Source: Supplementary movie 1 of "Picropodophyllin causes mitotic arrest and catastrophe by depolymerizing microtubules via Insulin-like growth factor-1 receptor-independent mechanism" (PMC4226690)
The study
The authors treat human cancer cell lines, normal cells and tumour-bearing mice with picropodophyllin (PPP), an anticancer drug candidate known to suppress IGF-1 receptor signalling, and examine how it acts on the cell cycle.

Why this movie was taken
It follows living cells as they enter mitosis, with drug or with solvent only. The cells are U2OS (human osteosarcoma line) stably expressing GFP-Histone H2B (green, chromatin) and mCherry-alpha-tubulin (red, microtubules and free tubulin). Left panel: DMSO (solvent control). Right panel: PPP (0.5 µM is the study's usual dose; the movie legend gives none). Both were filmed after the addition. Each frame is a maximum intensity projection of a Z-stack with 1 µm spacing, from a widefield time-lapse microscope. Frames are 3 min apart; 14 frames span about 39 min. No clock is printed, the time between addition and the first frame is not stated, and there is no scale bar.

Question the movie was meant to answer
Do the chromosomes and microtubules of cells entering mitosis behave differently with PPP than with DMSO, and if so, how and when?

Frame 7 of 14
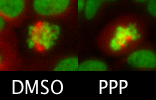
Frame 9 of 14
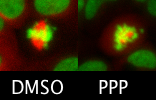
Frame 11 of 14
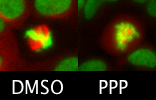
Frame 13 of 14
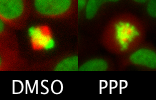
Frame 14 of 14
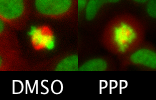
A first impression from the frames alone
The PPP spindle settles into a stable short state with two resolved poles instead of collapsing or recovering. In the frames, the two PPP tubulin foci stay resolvable and hold nearly the same spacing, well under half the DMSO pole distance, while the chromosomes stay around them without a plate. Strong loss of microtubules usually leaves no focused poles, and Eg5 block usually gives one monopole (established knowledge). A held short spacing suggests weakened outward and inward forces balancing at a new length (inference). PPP may therefore shorten microtubules at this dose without abolishing assembly. A spindle tilted in depth could look similar, and there is one cell per condition.

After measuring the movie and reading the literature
Drug-treated spindle stays short during the clip
In the one drug-treated cell filmed entering division, the two spindle poles start close together, move to about twice that spacing and then stay near half the control spacing for 18 minutes, shrinking slightly at the end, so a stable state is not shown.

This is 1 of 1 PPP cell against 1 of 1 control cell, in projection. The tests the claim needs, Z-stacks, more entering cells, later frames and motor or dose perturbation, cannot be run here. What follows is about this cell only.

Two tubulin foci stay resolved in all of frames 7-14. Their spacing in frames 8-14 is 9.3-11.2 pixels, or 8.3-10.1 by an independent fit, and a constant describes it best. That is about half the control spacing of 20-24 pixels, not 'well under half', and no plate forms.

Stability is not shown. The flat stretch lasts 18 minutes, and both estimators fall 17-18% over the last four frames, a window I chose afterwards. That late rate is about what the paper's metaphase collapse would predict, though the whole stretch is slower. The control also shortens in projection.

The first reader missed how this state was reached. Foci are about 4 pixels apart in frame 1 and reach 10 by frame 8, mostly after tubulin enters the nucleus at frames 3-4; control foci separate to 28 pixels by frame 5, as its nucleus begins to admit tubulin. But the PPP foci were already close in the frame labelled 1 minute after addition, so this cell may have been a late separator. Failure to lengthen afterwards fits the drug better. The array is not a miniature spindle: tubulin and chromosomes lie to one side of the pole axis.

Nothing repeats it: movie 2 shows no poles, and movie 3 starts from metaphase. There spindle contrast falls, although my length measure failed on that cell; Fig. 6D, from at least seven cells, shows collapse by 54 minutes. A tilted spindle is unlikely but open.

The source prints this cell to 28 minutes in Fig. 5A and says centrosomes stayed close and no bipolar spindle formed. It is the nearest paper I opened; only the spacing curve of one cell is new. Persistent poles, poor congression and occasional collapse under limited doses of microtubule destabilisers are known.

Verdict: a real single-cell detail, best read as incomplete centrosome separation under a microtubule destabiliser. Cause, steady state and motor balance remain untested.

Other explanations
(a) Slow collapse beginning near the end, about 0.4; it can follow the best explanation and overlaps with it. For: both estimators lose 17-18% over frames 11-14, at about the rate expected from Fig. 6D (my readings 4.7 to 2.9 um over 9-27 min, 38% in 18 min, or about 0.65 px/frame from 10 px). Against: over the whole of frames 8-14 the slope (-0.13 +/- 0.11 or -0.20 +/- 0.09) is well below that rate, and a constant has the lowest AICc.
(b) Normal-length spindle tilted in depth, about 0.1: about 62 degrees held for 18 min while in-plane angle turns from -43 to -60 degrees. Against: foci were close beside an intact nucleus, no plate or clear disc, off-axis tubulin. Only the Z-stack can exclude it.
(c) Authors' monopolar reading, mainly a naming difference. For: one-sided fan of tubulin and chromosomes. Against a strict monopole: spacing doubles and two foci stay resolved.
(d) True new steady state by motor balance, about 0.12: not excluded, not tested.
(e) Chance late-separating cell, unrelated to drug, about 0.15 for the starting closeness: 1 of 1 cell. Against as full account: no lengthening to control spacing 30 min after nuclear entry of tubulin.
(f) Blur, repeated frames or saturation: rejected for the PPP foci (0-17 saturated pixels; clear dip).

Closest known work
NEAREST OPENED: PMC4226690, the source itself: same cell, close centrosomes, no bipolar spindle, microtubule depolymerisation. Left as new: only a spacing-time curve for one entering cell (rise, flat stretch, slight late fall). PMC8657032 (opened by keyword): U2OS H2B-GFP/mCherry-tubulin with TH588 or 20-100 nM nocodazole, chromosomes trapped at poles, occasional collapse, syntelic attachments; same cell line and kind of drug, no pole-distance plateau in the passages read. PMC8655040 (opened by keyword): metaphase colchicine, bipolar arrested spindles in 30/33 cells at 50 nM and 20/20 at 300 nM, of which 5 lost microtubules and collapsed; poles can persist under a depolymeriser, but start is metaphase. PMC5386718 (opened by keyword): dose-graded tubulin inhibitors give multipolar spindles, short asters, foci or diffuse tubulin in arrested HeLa cells; no two-pole spacing. PMC9393730 (opened by keyword): RPE-1 spindle length against time; Eg5 inhibition gives monopoles, HSET loss 15.1 to 13.5 um; no depolymeriser. Jordan 1992 seen only as a citation, not opened; a lead only.

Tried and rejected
Repeated or spliced frames: none. Saturation as cause of the PPP foci: 0-17 pixels. Single unresolved monopole: clear dip. Automatic top-two peaks picked wrong spots in PPP frame 1 and DMSO frame 12; PPP refined from fixed starts. Two-Gaussian focus widths reach 3-4 px in frames 8-12, so those fits absorb spindle tubulin and are less sharp. Quadratic rise-and-fall has smaller residuals but higher AICc than a constant. Integrated polymer (38-42k PPP, 57-78k DMSO in most of frames 7-14) not used: saturation, different boxes, unknown scaling. Focus/cytoplasm contrast of about 7 not used: the fixed patch falls from 73 to 32 as the cell moves. Movie 3 PPP: peaks become noise after about frame 3 and Feret length does not shrink (19.9, 15.3, 18.4 ... 21.0 px), because the threshold takes in diffuse signal as contrast falls; this test therefore failed to show collapse, though it shows NOC shortening 20.2 to 11.4 px and DMSO constant. No scale bar, so no micrometres. Positive check: the peak method follows DMSO foci from 10 to 28 px over frames 1-5.

